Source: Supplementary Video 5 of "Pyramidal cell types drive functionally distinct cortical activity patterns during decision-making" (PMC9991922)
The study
The authors image calcium activity across the dorsal cortex of head-fixed mice with a widefield macroscope, comparing genetically or virally targeted types of pyramidal neuron while the animals do an auditory left/right decision task (touch handles, hear clicks, wait, lick a spout).

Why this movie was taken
It is an example session from one mouse with corticostriatal labelling ("CStr"). CAV-2-Cre, a retrograde virus, was injected into the dorsal striatum of both hemispheres of an Ai162;G6s2 reporter mouse, so the calcium indicator GCaMP6s is expressed in cortical neurons projecting to the striatum. Single panel: the dorsal cortex, both hemispheres. Colour is ΔF/F, scale -4 to 4%: red to yellow above baseline, black near zero, blue below. In the study, signals were corrected for haemodynamics using alternating blue and violet light, giving 15 corrected frames per second; playback speed is not stated. No clock, scale bar or task-event marker is visible in the frames checked.

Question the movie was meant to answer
What does the calcium signal from corticostriatal neurons look like across the dorsal cortex during the task, and how does it vary in space and time?

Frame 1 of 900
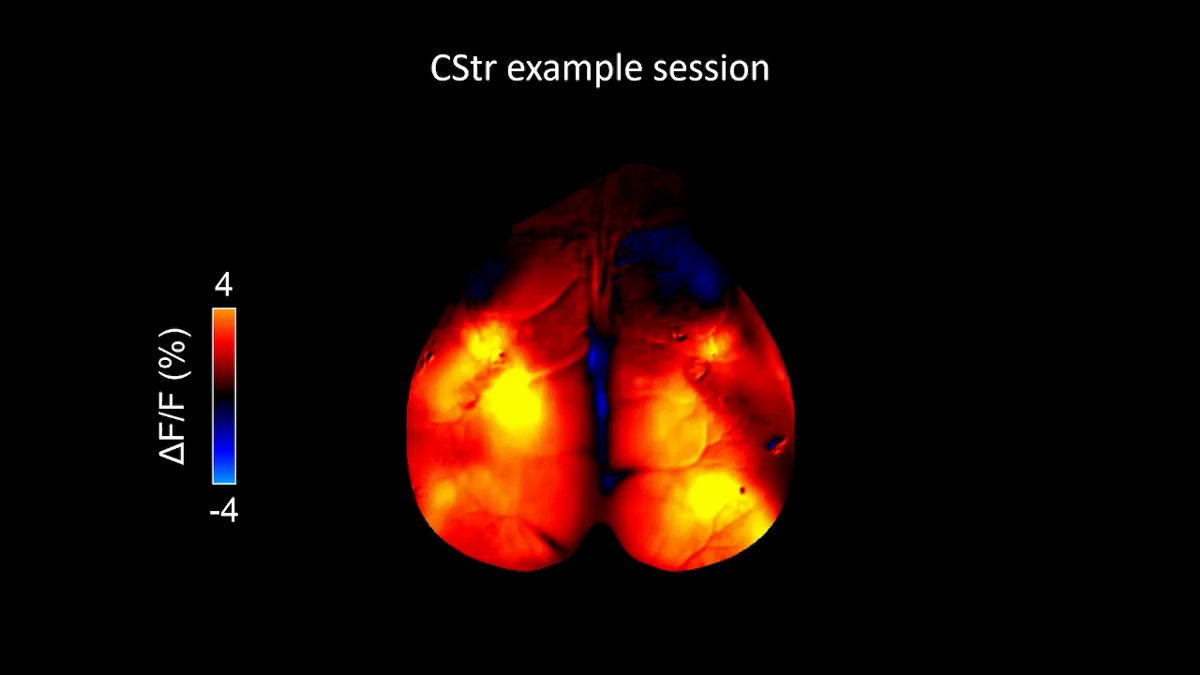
The system is a population of corticostriatal pyramidal neurons, whose axons carry cortical output to the dorsal striatum, a circuit involved in selecting and shaping actions. CAV-2-Cre enters their striatal terminals and travels back to the soma, where Cre switches on GCaMP6s. In other work these cells sit mainly in layer 5, with some in layer 2/3, and many project to both striata. Widefield imaging pools their dendrites, axons and somata, probably weighted toward superficial dendrites, so each patch reports summed spiking and input smoothed by the indicator's slow decay. The experiment asks which areas this output pathway recruits as the mouse grasps, listens, waits and licks.

The population is already broadly active, with most of parietal and posterior cortex above baseline. Activity peaks in separate patches: an anterolateral pair, roughly mirrored and probably in somatosensory cortex, a stronger left site further back, probably in limb or trunk cortex, and a right posterolateral site, probably visual. Lateral frontal cortex sits slightly below baseline, more extensively on the right. The two hemispheres therefore share a regional layout but differ in strength. Movement or sensory input could drive this, but the task phase is unknown. The midline dip follows the sagittal sinus, so it is probably vascular rather than neuronal suppression.

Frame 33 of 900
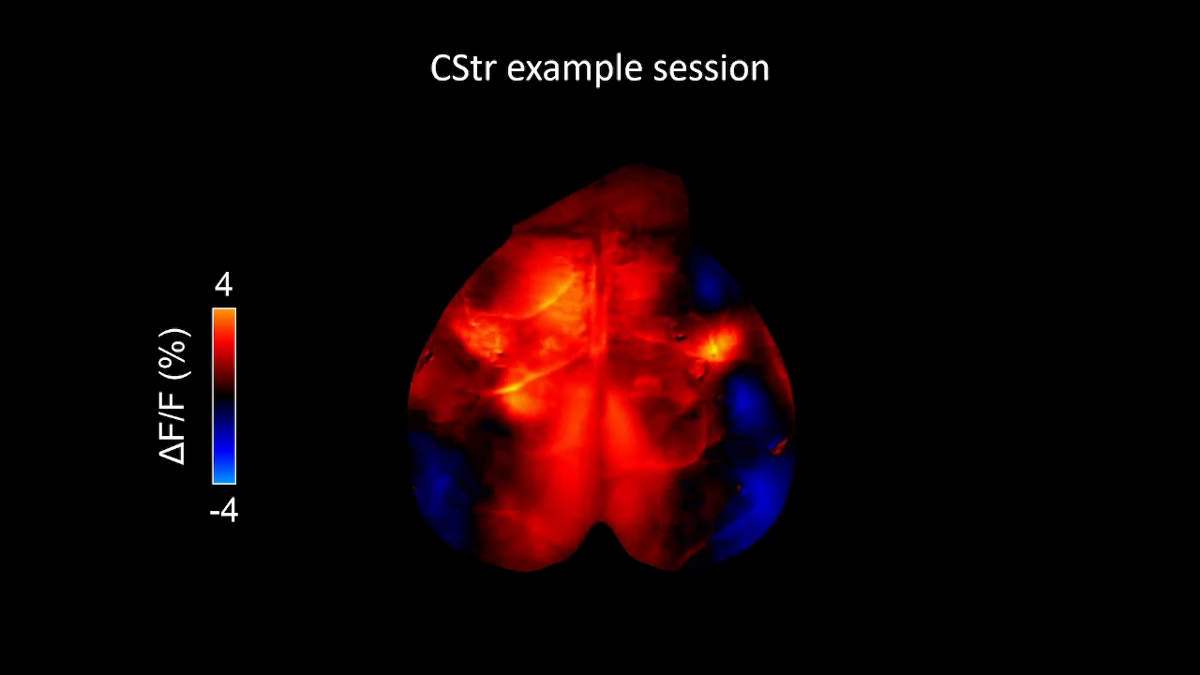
Corticostriatal output withdraws from visual and posterolateral cortex, while frontal, medial and anterior somatosensory cortex stay engaged. Left frontal cortex, probably secondary motor (M2), rises first while the left somatosensory patches are still beyond the display range, and right medial frontal cortex climbs more modestly. The right visual population, saturated at frame 1, then collapses fastest, from about 5% at frame 17 to near baseline at 33. The left somatosensory pair leaves saturation from about frame 23 and declines more slowly, still holding about 3.5%, and the right anterolateral site stays stronger. Posterolateral cortex falls slightly below baseline on both sides, while paired medial strips, probably retrosplenial cortex, remain active.

The areas' different timing argues against one global arousal signal. Visual drive may be ending while sensorimotor and frontal neurons stay engaged, as in movement or preparing an action, but no task marker confirms this. Falling spiking plus calcium clearance could explain the drop; below baseline means less than the reference level, not necessarily active inhibition. The sinus turns from negative to positive by frame 12 and nearby vessels stand out, supporting a residual vascular or motion contribution there.

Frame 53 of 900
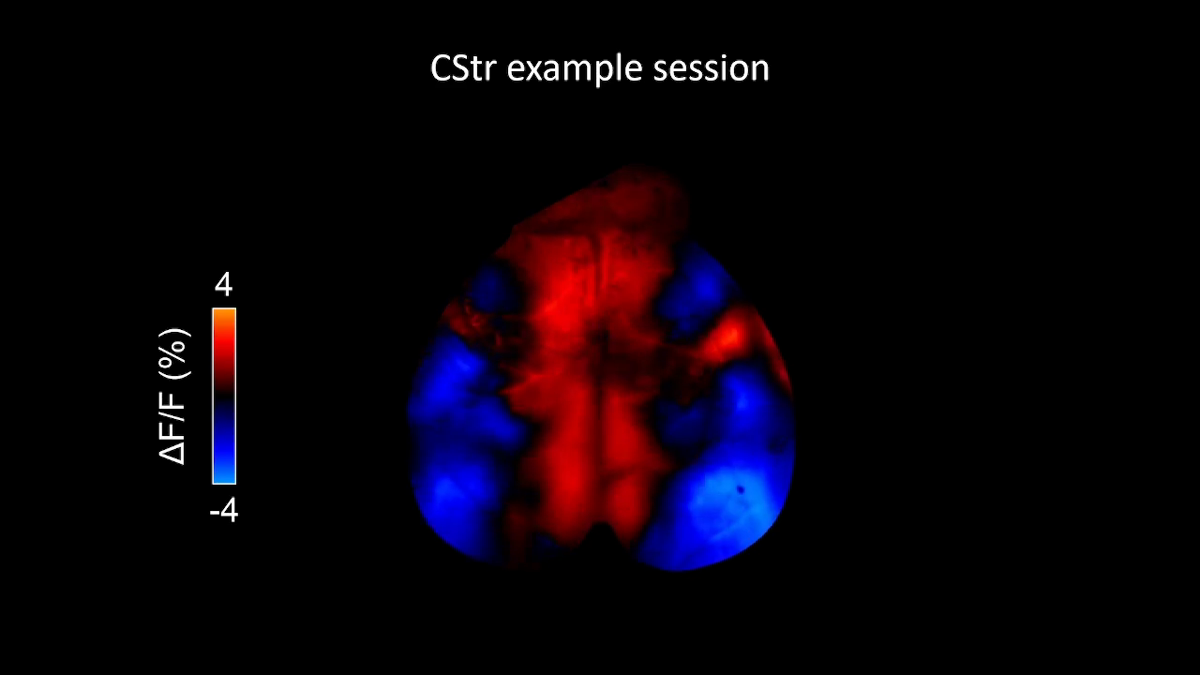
Corticostriatal output contracts to a medial band, with paired retrosplenial and frontal cortex staying above baseline as lateral sensory areas fall below it. Most of the lateral drop is over by frame 41, when left lateral somatosensory cortex joins the posterolateral areas; right visual cortex keeps sinking and is lowest by frame 53. Left M2 weakens but stays positive, so its earlier surge is ebbing. The right anterolateral site persists while its left partner fades to near baseline, which suggests one-sided input or movement rather than a uniform loss of arousal.

Retrosplenial activity dips around frame 41 and partly recovers by 49, while lateral cortex stays low. The medial and lateral populations are therefore probably under different drive, perhaps during a quieter, waiting-like state, though the task phase remains unknown.

The brief frontal midline flare, peaking around frames 43–46, is probably not spiking: it follows the sinus, ends abruptly and borders a negative stretch, as residual blood or motion signals would.

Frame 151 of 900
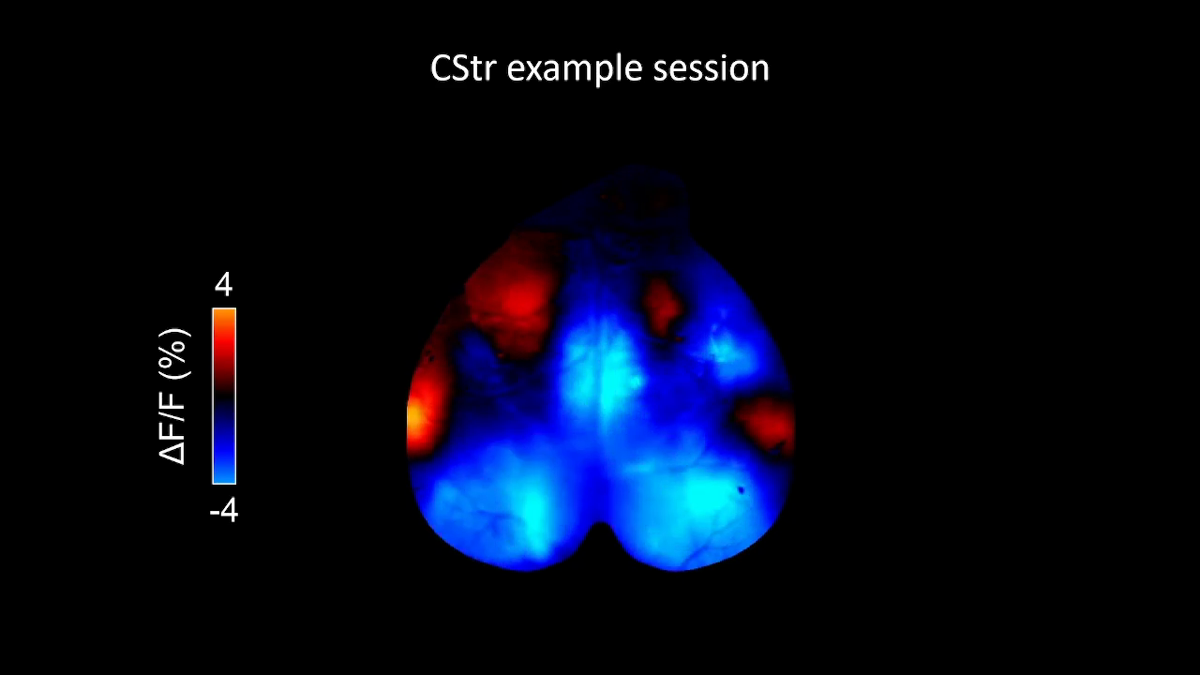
Corticostriatal output sinks to a widespread low, and when it is next seen changing, lateral and frontal cortex lead instead. The medial band shrinks between frames 53 and 77 and ends almost entirely below baseline, while the right anterolateral site outlasts it at about 2% and right visual cortex falls beyond the display range. A weak left lateral-edge signal is only just present at 77.

From 77 to about 141 every area changes in a straight line, one image blending into the next. Neural activity would not do this, so the stretch is probably a filled gap, perhaps between trials; it cannot show which population rose first. By 141 a left lateral population, probably auditory cortex, and left anterolateral frontal cortex are active, with weaker right counterparts. The frontal patch lies lateral to the earlier left M2 focus, so a different population is probably recruited. Joint lateral and frontal activity would fit clicks engaging action-planning circuits, but orofacial movement could also explain it.

Between 141 and 151 these sites strengthen while medial and visual cortex drop sharply on both sides, so output becomes more selective; reduced excitatory drive or local inhibition could contribute. The midline streak flips sign repeatedly between 57 and 77 and is probably vascular, but the later, broader bilateral medial drop probably includes neurons.

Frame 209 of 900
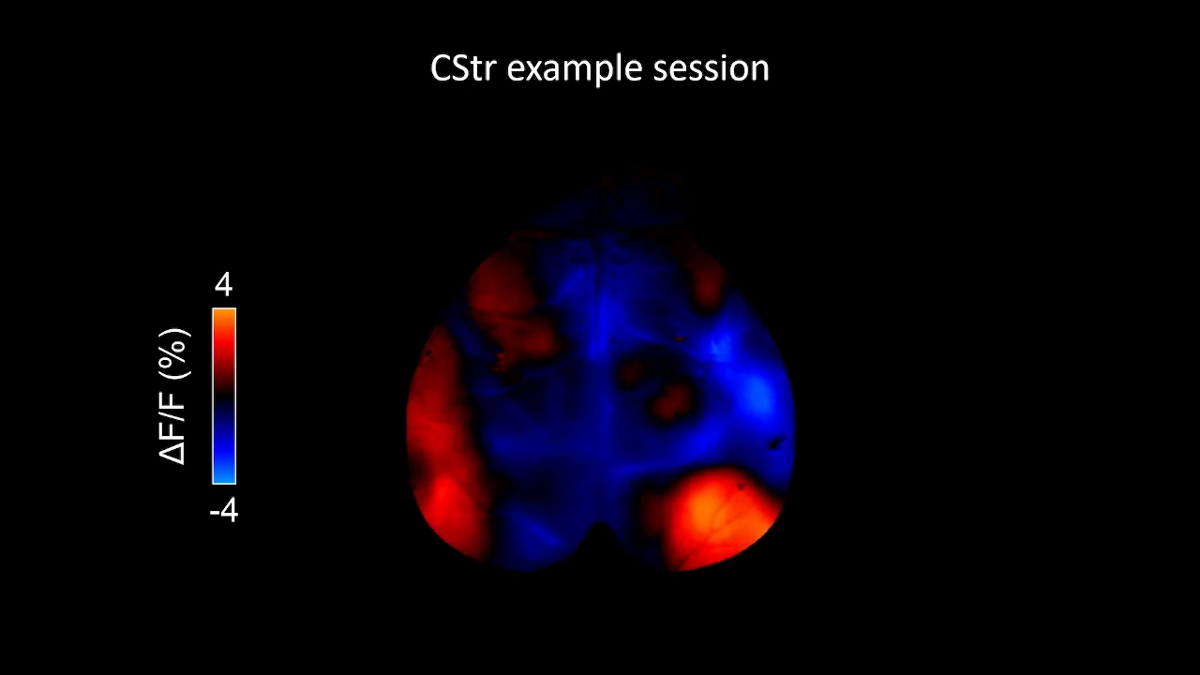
Corticostriatal output leaves its widespread low and becomes strongly asymmetric, led by left frontal and lateral cortex and later by right visual cortex. The low holds through frame 171, with right visual cortex at its deepest and even the left lateral population easing from about 4 to 2.5%. By 181, medial and left posterior cortex have risen sharply toward baseline while left frontal and lateral cortex strengthen again. This near-simultaneous change suggests a shared drive, such as movement onset or arousal, added to local inputs.

The left frontal and lateral populations peak around 191–195, but the right lateral site fades and falls below baseline. The left lateral peak now sits slightly forward of its place at 151, so face or whisker somatosensory cortex may contribute beside auditory cortex. Bilateral auditory drive alone explains this poorly; lateralised clicks, right-sided whisker input or preparation of a rightward lick could, though none is marked. Left lateral activity then extends backward as the frontal response ebbs.

Right visual cortex recovers in small patches by 191–199, then surges by 209. Its late, local rise suggests separate recruitment, perhaps by visual input or movement. Negative streaks along the sinus and surface vessels are probably residual blood signals.

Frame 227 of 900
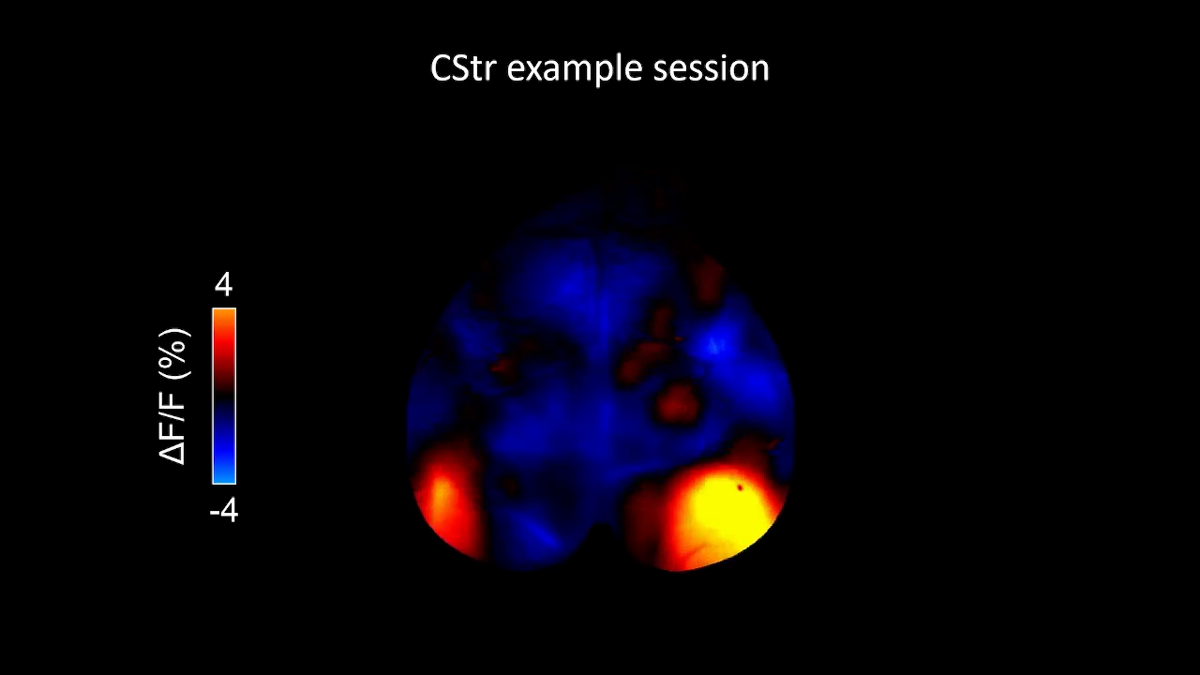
Corticostriatal output becomes concentrated in visual cortex, with a brief bilateral sensorimotor response on top. Right visual cortex keeps climbing, exceeds the display range by about frame 215 and stays there, so its true peak is hidden. Paired parasagittal populations, probably limb motor and somatosensory cortex, rise by frame 212, peak around 218–221 and largely collapse by 227. Their rough mirror symmetry would fit a two-handed handle movement or postural adjustment, though neither is marked. Right lateral somatosensory cortex stays below baseline, so recruitment is selective. Weaker, near-simultaneous shifts across medial and anterior cortex suggest an added shared drive or residual blood signal.

Left lateral frontal activity is mostly gone by 212, and the probable auditory population drops below baseline by 227, while a left posterolateral focus persists. The earlier backward "extension" was therefore probably separate recruitment of left visual cortex. Visual activity outlasting the sensorimotor response suggests sustained local or thalamic input rather than movement alone.

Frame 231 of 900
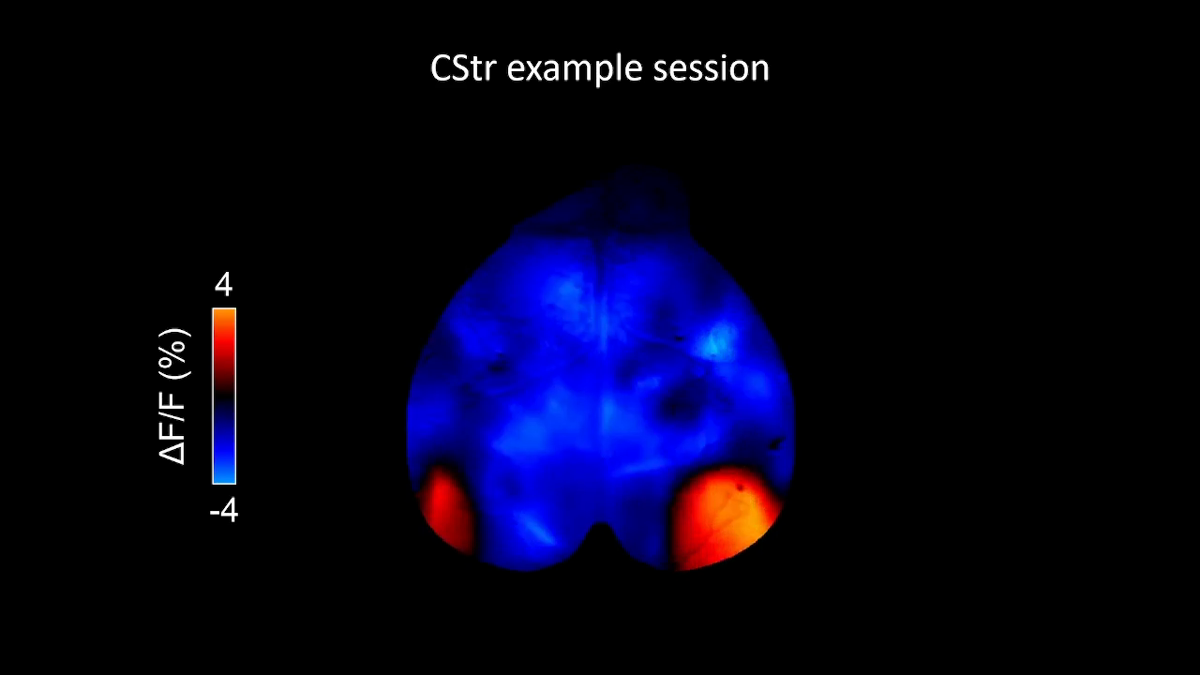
Corticostriatal output falls across almost the whole dorsal cortex, leaving visual cortex as the only strong source. The last limb sensorimotor patches on both sides sink to or below baseline, mostly by frame 229, with a right parasagittal remnant lost by 231. Medial frontal and parietal-retrosplenial cortex fall further, while right lateral somatosensory cortex remains among the lowest areas. Visual cortex is now declining too: the right side returns to about the top of the display range and the left weakens, so the visual response has passed its peak.

The regional ranking is largely kept as every area drops, so a shared decrease is probably added to local patterns, and the shrinking visual patches need not mean that fewer neurons are recruited. The fall is steady, with the cortical average losing about 0.4% per frame, rather than a single step, so waning arousal- or movement-related drive plus calcium clearance could contribute. Its reach to the anterior margin means that residual blood or motion signal may still add to it.

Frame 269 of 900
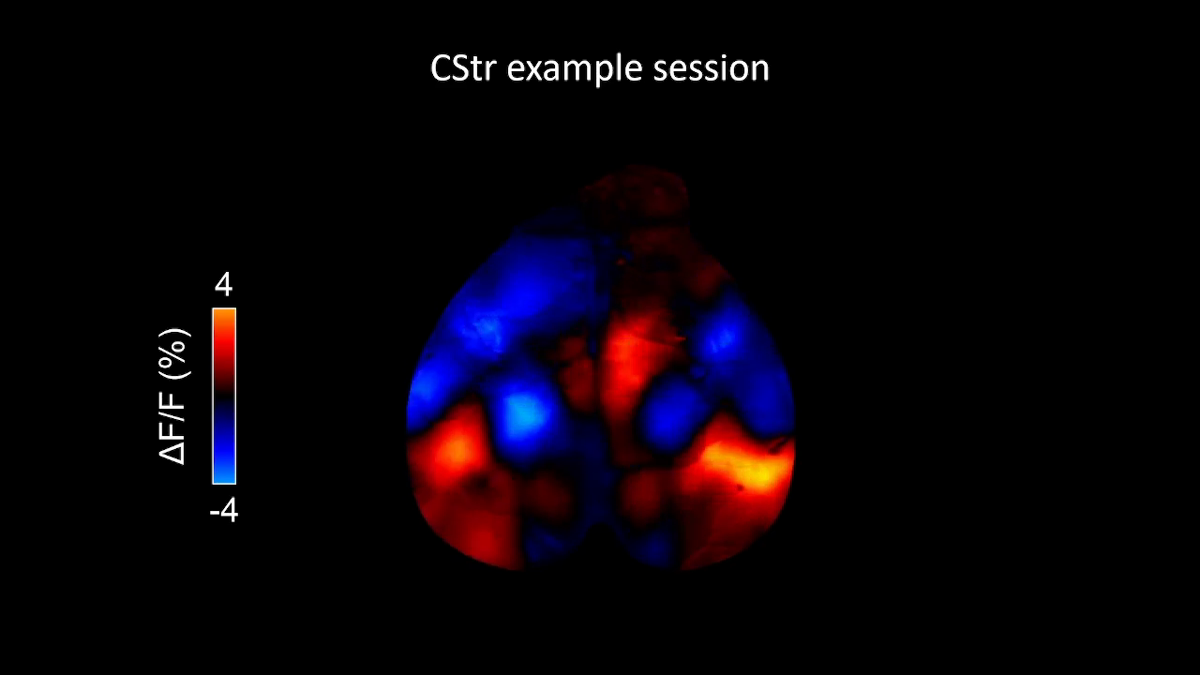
Corticostriatal output reaches its low, then rebuilds in a sharply patterned form: a medial frontal strip first, then posterior cortex on both sides. The low deepens until about frame 237 while the visual response keeps fading. By 244 right medial cortex, probably M2 and cingulate, crosses baseline; a weaker left partner follows by 250. The right strip peaks near 263 and is ebbing slightly by 269.

Right posterolateral cortex re-intensifies by 256, but its peak now lies along the front edge of the earlier visual focus, and the left side follows by 263. A neighbouring population, perhaps higher visual or auditory cortex, has probably been recruited. Weaker paired posteromedial sites join them.

Paired parasagittal patches, probably limb or trunk somatosensory, and anterolateral cortex stay below baseline, so limb sensory input explains this poorly. The staggered rise suggests medial frontal and posterior association areas engaging together, perhaps for attention or action preparation. Stronger right-sided frontal activity, the reverse of the earlier left lead, could reflect a different choice or orienting direction, but neither is marked.

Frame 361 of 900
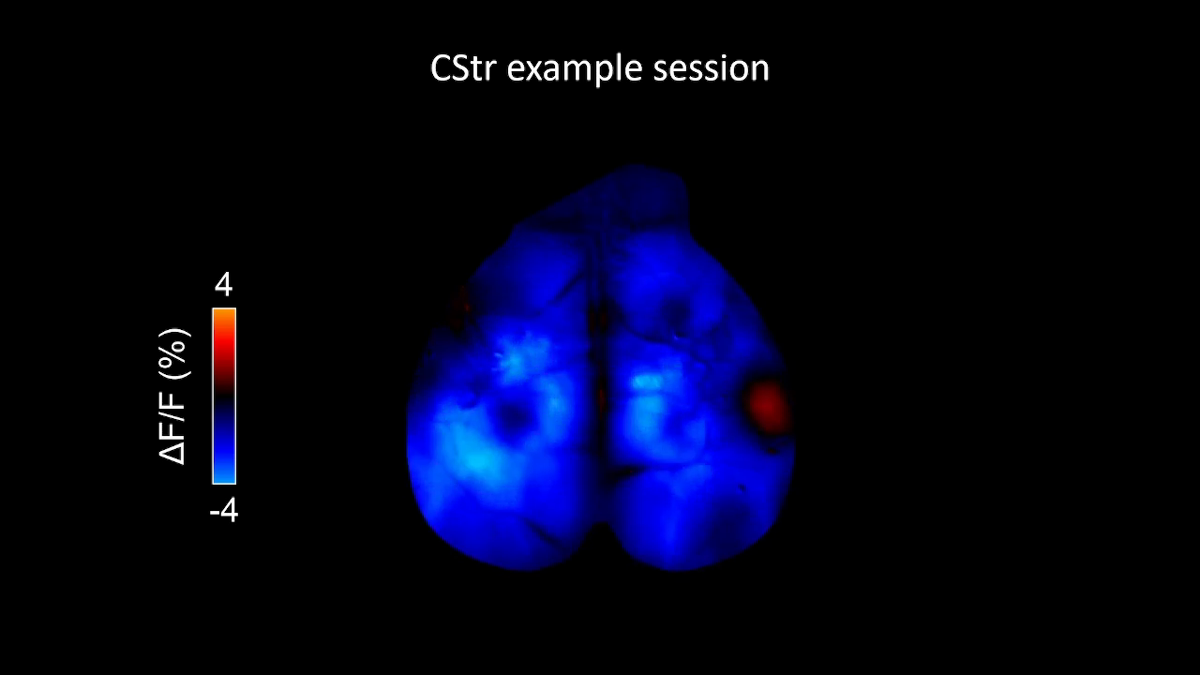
Corticostriatal output spreads into a broad, right-weighted activation, then withdraws in steps to a deep, widespread low. The medial frontal strip largely drops out by frame 275, falling on the right from about 4 to 1%, as right lateral frontal and lateral cortex begin to rise; the broad activation is therefore not simply growth of that strip. By frame 284 most right-hemisphere areas and left posterior cortex have joined in, and by 300 the midline and limb-related right cortex are included, while left frontal and left lateral populations stay below baseline. This suggests a shared drive, perhaps arousal or movement, added to lateralised inputs.

Frontal and lateral cortex drop out first, between 300 and 330, leaving a medial band and visual cortex. The left visual population is lost by 346 and the right, the longest lasting, by 361. The last medial signal narrows onto the sinus and a side vessel, so that remnant is probably vascular.

In the final low, the left limb site that was deepest at 269 is less negative than its surround, so the decrease is not uniform. A small right lateral focus, probably auditory, appears only after 346. Broad activity, a medial-visual remnant and a low loosely recall frames 1–77, but the active areas differ, so this is weak evidence for a repeating sequence.

